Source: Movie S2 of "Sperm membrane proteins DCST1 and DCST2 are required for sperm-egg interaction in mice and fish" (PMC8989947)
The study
The authors disrupt the genes Dcst1 and Dcst2, which encode multi-pass membrane proteins and are strongly expressed in the testis, in mice and zebrafish, and test how mutant sperm behave with wild-type eggs.

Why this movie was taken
It belongs to the mouse in vitro fertilization (IVF) tests. Cumulus-intact wild-type eggs were incubated with sperm from Dcst2 knockout males (most likely the Dcst2 d25/d25 line, a 25-bp frameshift deletion, which the paper uses unless otherwise specified). The eggs were not made zona pellucida (ZP)-free for this test. A companion movie shows Dcst1 knockout sperm. The view is a single panel of transmitted light with no fluorescent marker, so colours and shading report no label. Several eggs are in view. No clock or scale bar is visible in the frames supplied, and the frame interval is not stated; the related still figure was taken after 8 h of incubation, but whether the movie was taken then is not stated.

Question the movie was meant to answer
After IVF with Dcst2 knockout sperm, where are the sperm relative to the eggs, what are they doing, and what state are the eggs in?

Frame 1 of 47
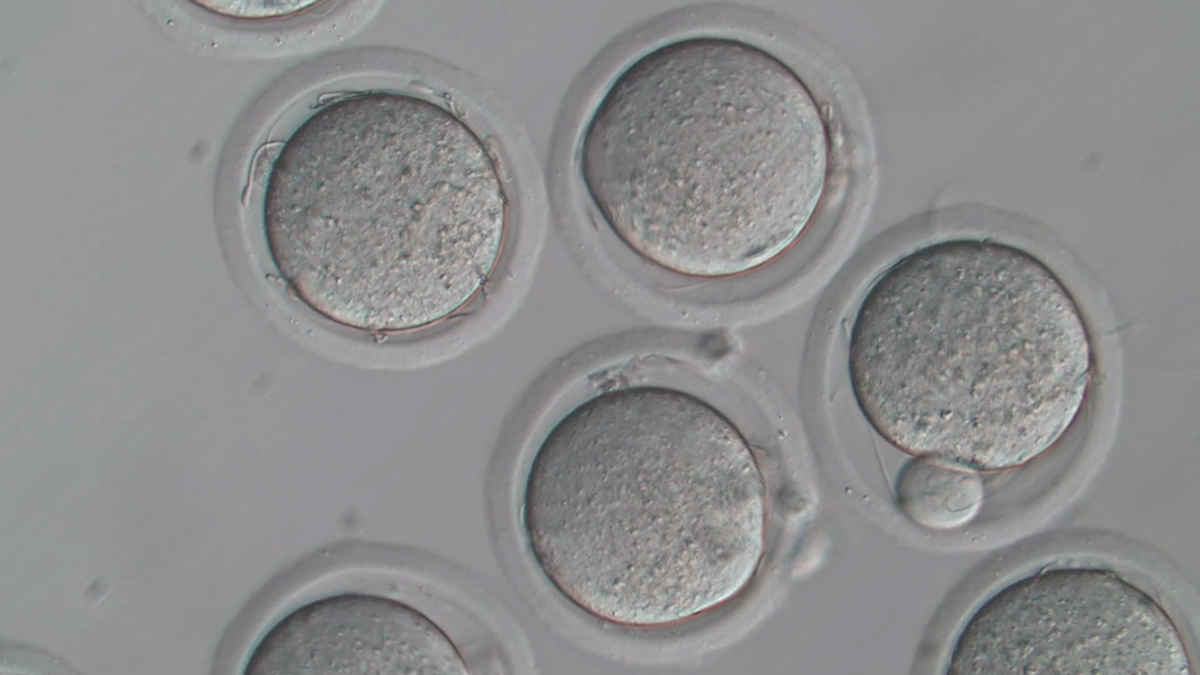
These are ovulated mouse eggs, each a large granular oocyte inside a glycoprotein coat, the zona pellucida, with a fluid-filled perivitelline space between coat and plasma membrane. Normally a capacitated sperm passes the cumulus, penetrates the zona, binds the egg membrane (IZUMO1 on sperm, JUNO on egg) and fuses. Fusion triggers calcium oscillations, completion of meiosis II with a second polar body, cortical granule release that limits further sperm entry, and later two pronuclei. The movie tests which of these steps sperm lacking DCST2 can still perform.

The cumulus cells have largely dispersed, and sperm have already crossed the zona of all four eggs that lie fully in view: several around the upper left oocyte, a cluster above the central one, a fine flagellum beside the right-hand egg's polar body and a short dark tail beside the upper middle oocyte. Zona penetration therefore does not require DCST2. Crowding fits a missing block after arrival, but is weak evidence, because the block to penetration is slow even in normal fertilization (PMC12894720). One flagellum also runs through the right-hand zona to the outside.

The eggs are uncleaved, with no clear pronuclei in this focal plane. One carries a polar body, probably the first. The upper middle oocyte bulges on one side over granule-poor cytoplasm, probably the cortex over its metaphase II spindle, though a fertilization cone could look similar.

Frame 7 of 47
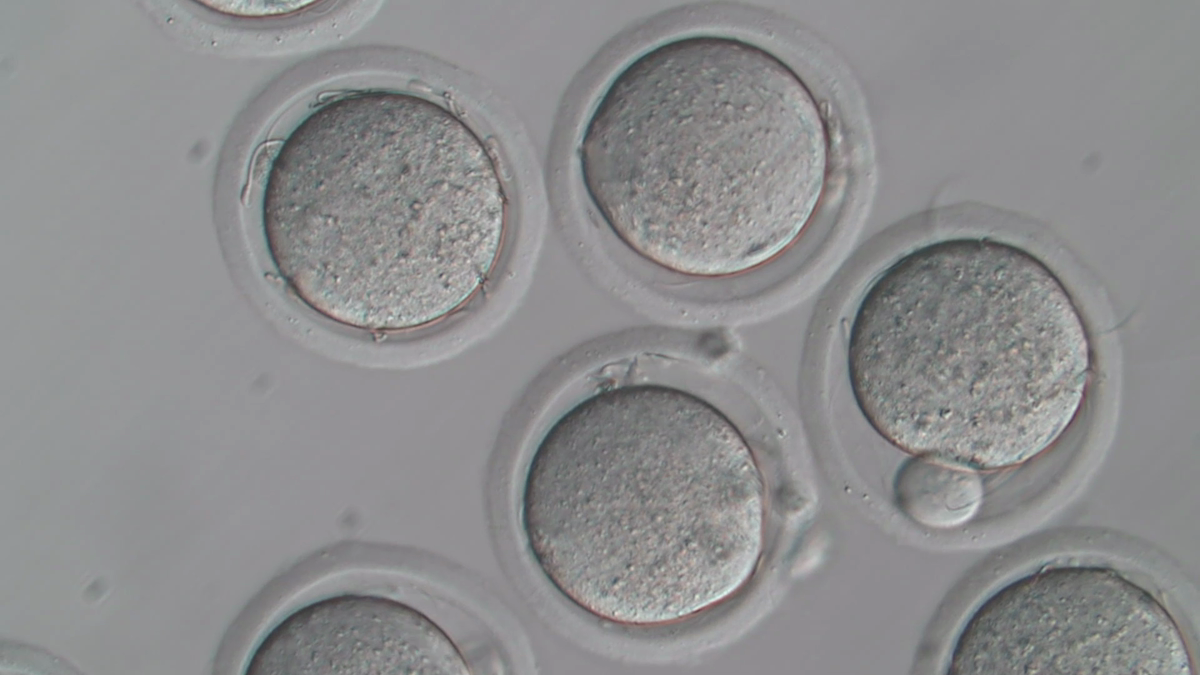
Dcst2-mutant sperm are alive and beating inside the zona of all four eggs, so dynein-driven flagellar bending continues without DCST2. Above the central egg, tails change angle from frame to frame and one stands up as an oblique line between oocyte and coat, yet the group stays where it was. In the right-hand egg, the straight flagellum beside the polar body shifts and fades within the interval; in the upper middle egg, a short tail bends against the oocyte and a small profile appears on the tip of its bulge.

Most sperm around the upper left egg barely move, but one on the side facing the central egg bends its tail repeatedly while a bead at the other end stays fixed at the oocyte margin. That looks like a sperm held at the oolemma, although confinement could also fix it. The flagellum through the right-hand zona swings its outer part without being drawn in.

In wild-type mouse IVF, the fertilizing sperm stops beating at fusion (PMC12894720), so continued beating suggests these sperm have not fused; stillness of the others does not prove that they have. No egg shows cleavage, a new polar body or visible pronuclei, but the frame interval is unknown.

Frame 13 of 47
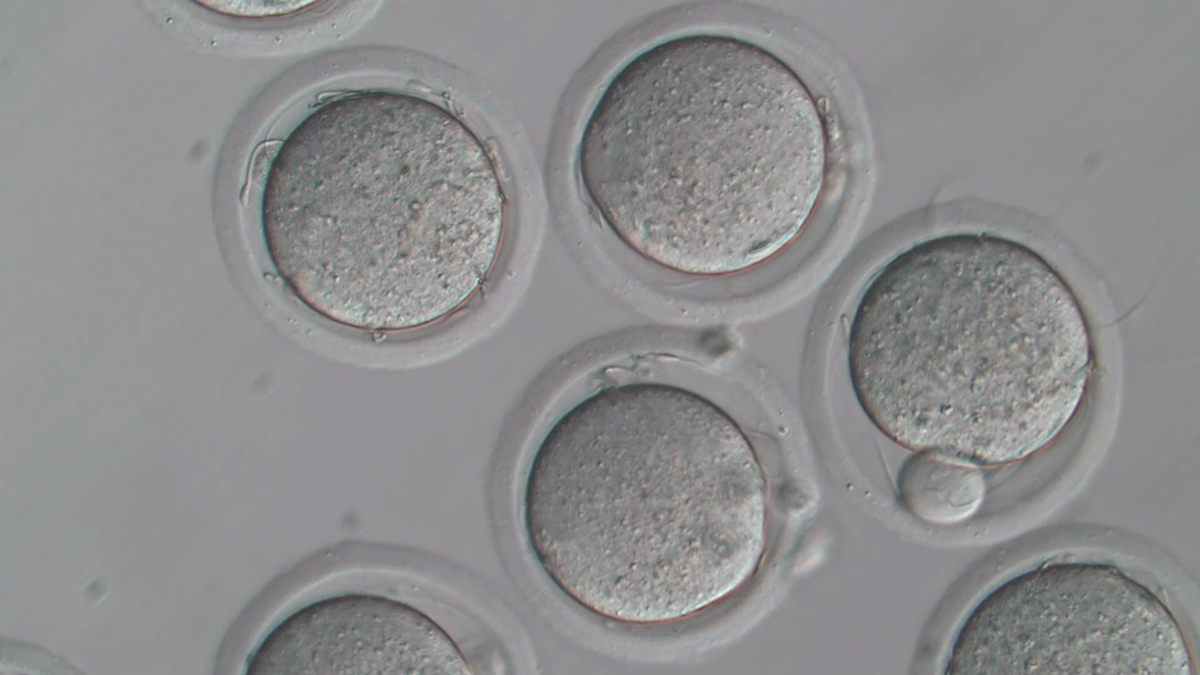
The Dcst2-mutant sperm keep beating in every zona, and two oocytes begin to move inside their coats beside them. In the right-hand egg, the straight flagellum beside the polar body returns by the end of the interval, probably swinging back into focus. Above the central egg, a long thin tail sweeps along the perivitelline gap for about three frames, and the upright tail then folds down along the coat, but the group does not disperse. Another fine tail bends on the side of the central egg facing the right-hand one. The anchored sperm on the upper left egg still moves its tail about a fixed point, while its neighbours stay quiet.

The granule patterns of the central and upper middle oocytes change clearly over the interval, whereas those of the upper left and right-hand oocytes hardly change. Slight turning or tilting of the first two, probably pushed by beating flagella, explains this better than a general change of focus; cytoplasmic movement remains possible.

These sperm still have the ATP and dynein activity to bend their tails, so immobility cannot explain a failure to fertilize in them. A defect at the egg membrane is likelier. No egg extrudes a polar body, forms visible pronuclei or cleaves.

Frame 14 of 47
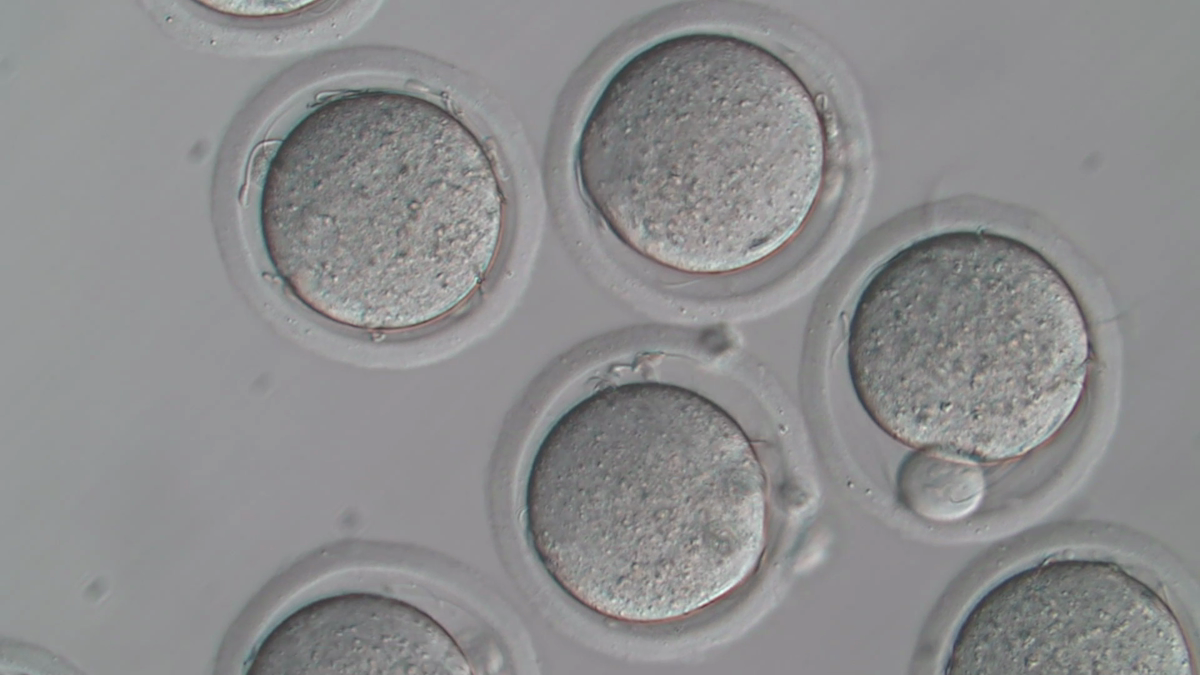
The Dcst2-mutant sperm inside the right-hand egg's zona keeps beating without travelling. The straight flagellum beside the polar body is almost gone after one frame, which supports a tail swinging through the focal plane. Farther along the same perivitelline gap, a small hooked profile stays in place while a fine tail segment beneath it now angles toward the zona. The two segments could belong to one long flagellum, but the join is not visible.

The tail on the side of the central egg facing it also changes from a broad arc to a shorter, straighter line at the oocyte margin, and the cluster above rearranges without dispersing. On the upper left egg, the anchored sperm's tail bends again. A tail that bends about a fixed point suggests that the head is held, either by adhesion to the oolemma or by confinement. Either fits sperm that have arrived at the egg but not fused, though neither proves it.

Several eggs shift slightly in this step, and the central oocyte's granule pattern changes most, so it has probably been nudged within its coat. No egg shows a new polar body or cleavage.

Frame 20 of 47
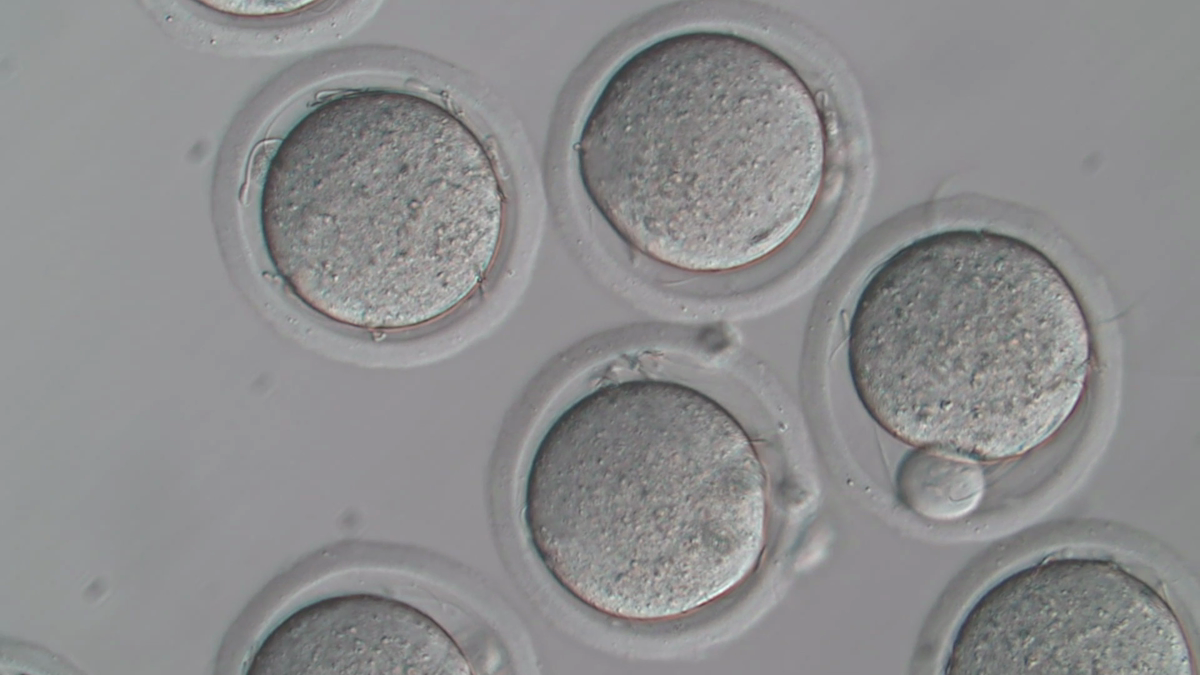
The Dcst2-mutant sperm in the upper middle egg presses its flagellum along the oocyte and then moves away from it. A dark curved profile hugs the side of the oocyte that faces the upper left egg, then thins out over the interval. By the last two frames a small bead sits on the tip of the oocyte's bulge, close to where a small profile showed earlier, and a short fine tail juts out farther along. The bead could be a sperm head or a flagellar bend seen end-on, and the two parts may not belong to one cell.

In the right-hand egg, the straight flagellum beside the polar body returns and shifts angle while the hooked profile above it stays put. The segment under the hook shows in the same frames, so the two do not take turns; one long sperm or two sperm are both possible. The cluster above the central egg keeps bending without dispersing. On the upper left egg, the anchored sperm's tail opens into a loop away from the oolemma and closes again, while its neighbours stay still.

Persistent beating against the egg surface in all four eggs fits arrest after zona penetration and before fusion, although adhesion and confinement remain indistinguishable. No egg shows activation or cleavage.

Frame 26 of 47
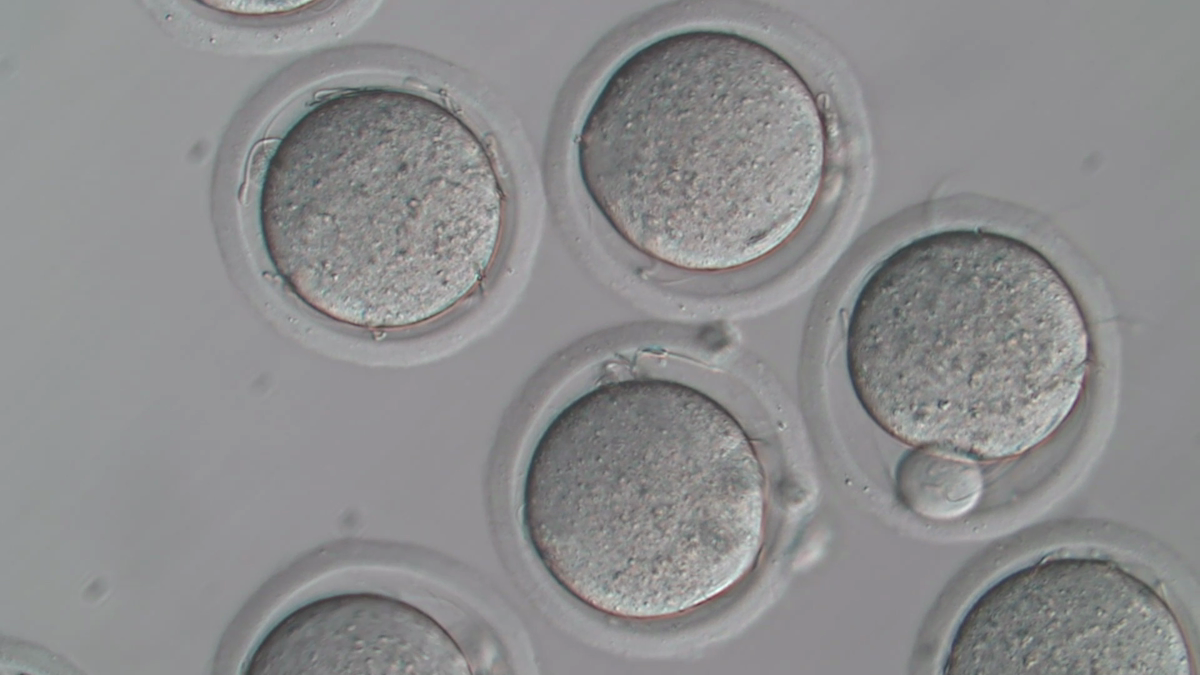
The Dcst2-mutant sperm inside the zona are still driving their flagella, and one can now move part of its body along the egg without leaving it. In the upper middle egg, the short tail segment in the perivitelline space shifts step by step along the gap, away from the bead on the tip of the oocyte's bulge, and ends as a small bead with a trailing thread. The bulge keeps its shape as the tail moves, so it belongs to the oocyte rather than being pressed out by this flagellum. Whether bead and segment are one sperm remains unseen.

Above the central egg, a tail opens out partway through the interval and stays extended along the inner zona, while its cluster holds position. In the right-hand egg, the segment below the hook persists while the tail beside the polar body comes and goes.

On the upper left egg, the anchored sperm still bends its tail close to the oolemma; the others there are nearly still. No egg forms a second polar body, distinct pronuclei or a cleavage furrow. Motility persists without visible progress to fertilization.

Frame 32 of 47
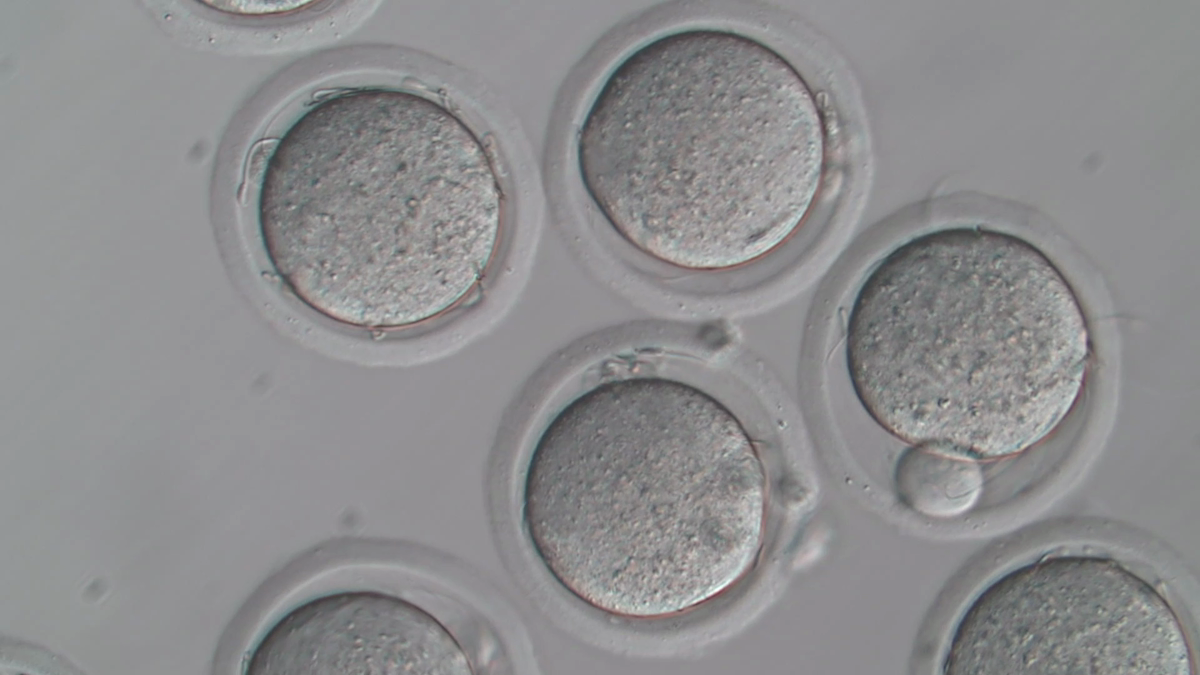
The Dcst2-mutant sperm keep cycling their flagella inside the zona without visibly entering the eggs. Beside the right-hand egg's polar body, a straight tail fades, returns clearly for two frames, then disappears again, while the hooked profile stays put and the segment below it becomes more distinct. For those two frames both segments show together. One long flagellum is still possible, but so are two sperm.

Above the central egg, the tail along the inner zona withdraws and later extends again within a stationary cluster, which is reversible bending rather than progress. In the upper middle egg, the mobile segment persists, then gives way to a faint arc, and the bead at the oocyte margin is lost. The sperm has probably moved or left focus; its loss is not evidence of fusion. On the upper left egg, the anchored sperm's tail again opens a small loop away from the oolemma and its fixed end does not sink into the oocyte.

No egg gains a second polar body, visible pronuclei or a cleavage furrow, so sperm activity still brings no visible egg response.

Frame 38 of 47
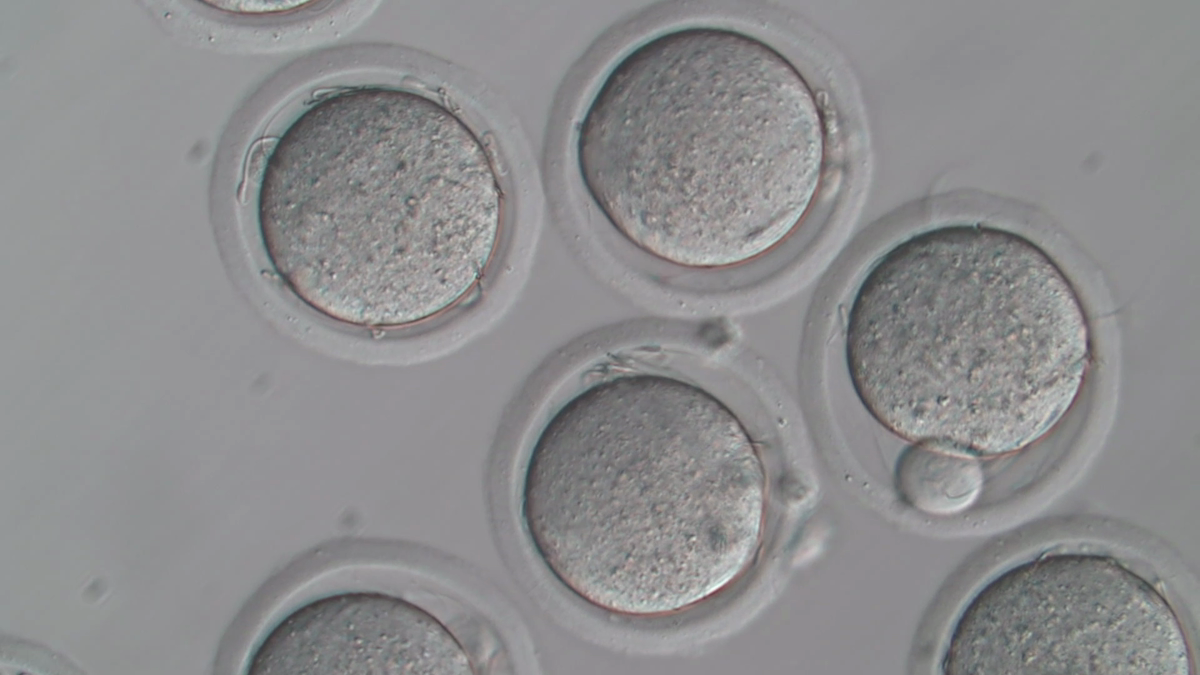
The Dcst2-mutant sperm are still beating in place inside the zona, and the central oocyte shifts beside its cluster. Its granule pattern changes more here than in any other egg, and a dusky patch in its cytoplasm darkens from about frame 36. With no membrane outline and no other sign of activation, the patch is not convincing as a pronucleus; turning of the oocyte, or an overlying out-of-focus sperm or cell, could bring it into view. Above it, a flat-lying tail lifts obliquely within the stationary cluster.

In the right-hand egg, the straight tail beside the polar body is absent at first, appears clearly for about two frames at changing angles, then fades. The segment below the fixed hook weakens and has not recovered by the end, so the two are not simply taking turns. In the upper middle egg, a small mark is again visible at the tip of the bulge, which supports its earlier loss being a focus change or movement. The flagellum through the right-hand zona still swings.

The anchored sperm on the upper left egg keeps its tail looped out while its neighbours stay still. No egg forms a new polar body, clear pronuclei or a cleavage furrow. Motility without progress fits a block at the egg membrane, but the movie cannot separate failed adhesion from failed fusion.

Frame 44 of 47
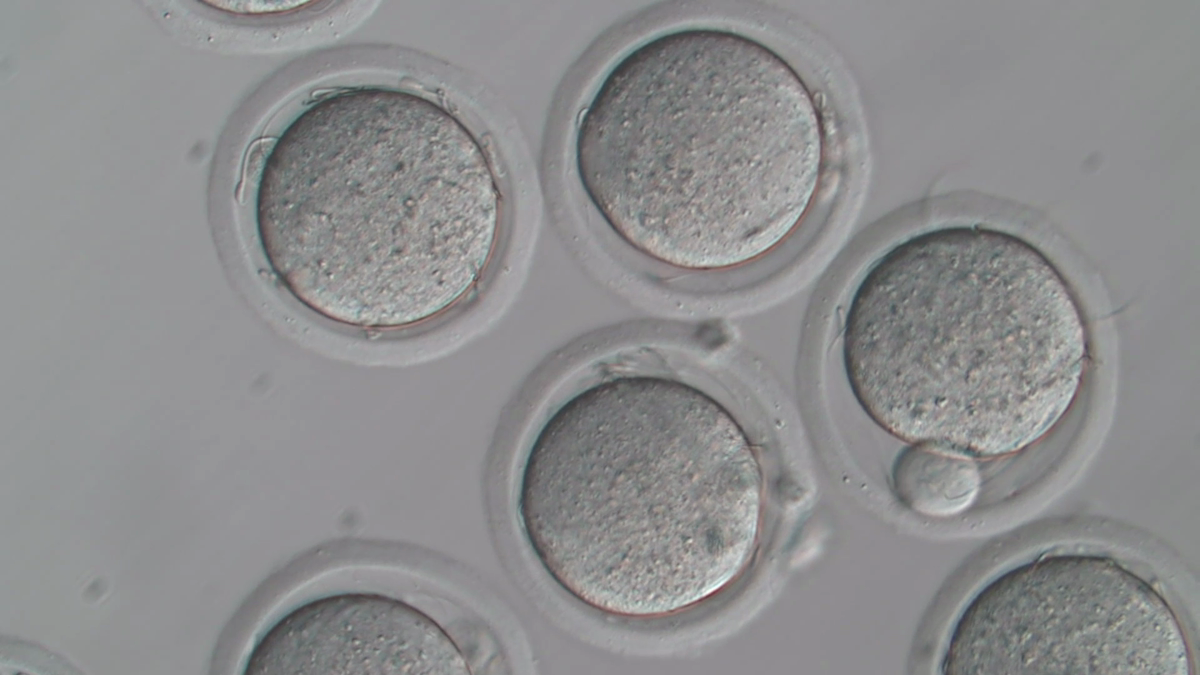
The Dcst2-mutant sperm remain motile but stalled between zona and oocyte, and this stretch strengthens that reading without adding a new step. Above the central egg, the oblique tail settles back along the zona, then the fine tails regroup and one fans down toward the oocyte, while the cluster keeps its place. The flagella are still doing work, yet no head can be seen sinking into the egg. The dusky patch in that oocyte stays dark and still gains no outline.

In the upper middle egg, the bead at the oocyte margin gives way to a small hooked profile projecting into the gap. That suggests a bending flagellum rather than a fixed head, though focus could contribute. In the right-hand egg, the segment below the hook sharpens while the tail beside the polar body is at most faint.

On the upper left egg, the anchored sperm holds a bright loop of tail away from the oolemma; its neighbours stay still. No egg extrudes a new polar body, forms clear pronuclei or cleaves, but the unknown frame interval limits what that absence can prove.

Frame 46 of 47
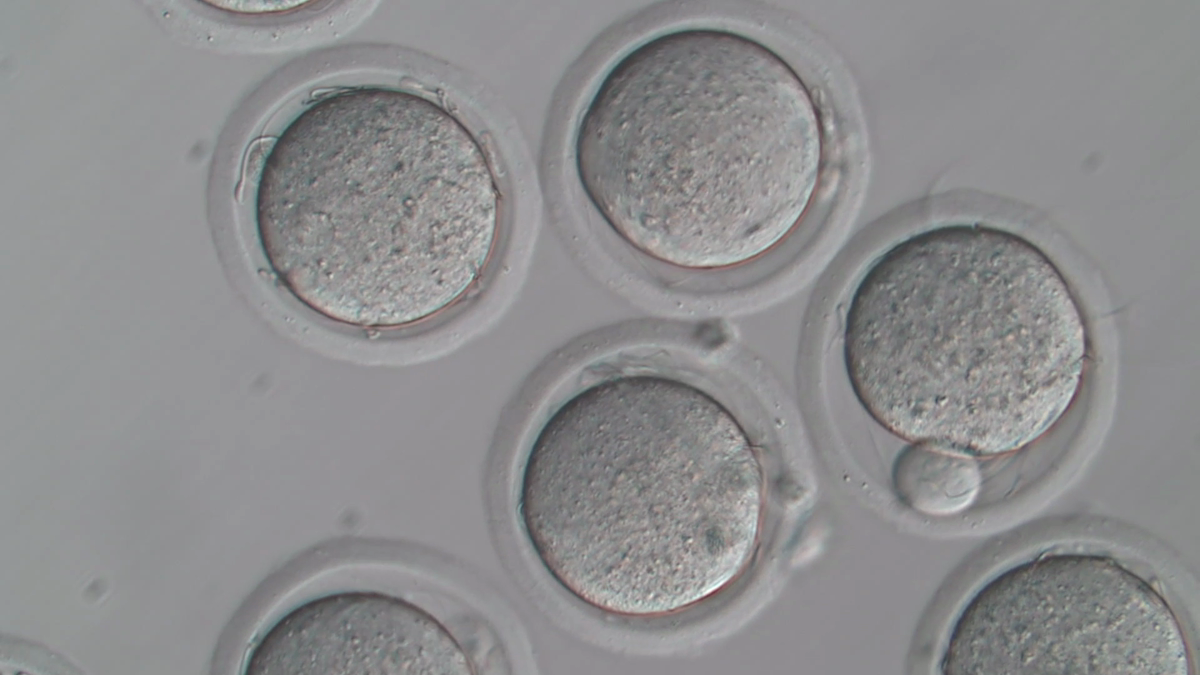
The Dcst2-mutant sperm keep moving in these two frames without entering an egg. In the upper middle egg, the small hook near the tip of the bulge flattens and is then lost, while a thin line shows farther along the gap; the outline of the oocyte itself does not change. Its granules look rearranged across much of the oocyte, while the other three oocytes change little. Slight turning of the whole oocyte or a small vertical shift inside its coat explains that better than a local dent. A confined beating flagellum could supply the force, but nothing here shows that it does. The hook's disappearance is not evidence of fusion.

Above the central egg, the tails that had fanned toward the oocyte gather back along the zona, and the cluster stays put. On the upper left egg, the anchored sperm's loop collapses toward the oolemma and partly reopens.

No egg gains a new polar body, clear pronuclei or a furrow. The sperm still appear stalled after zona penetration, with adhesion and fusion defects unresolved.

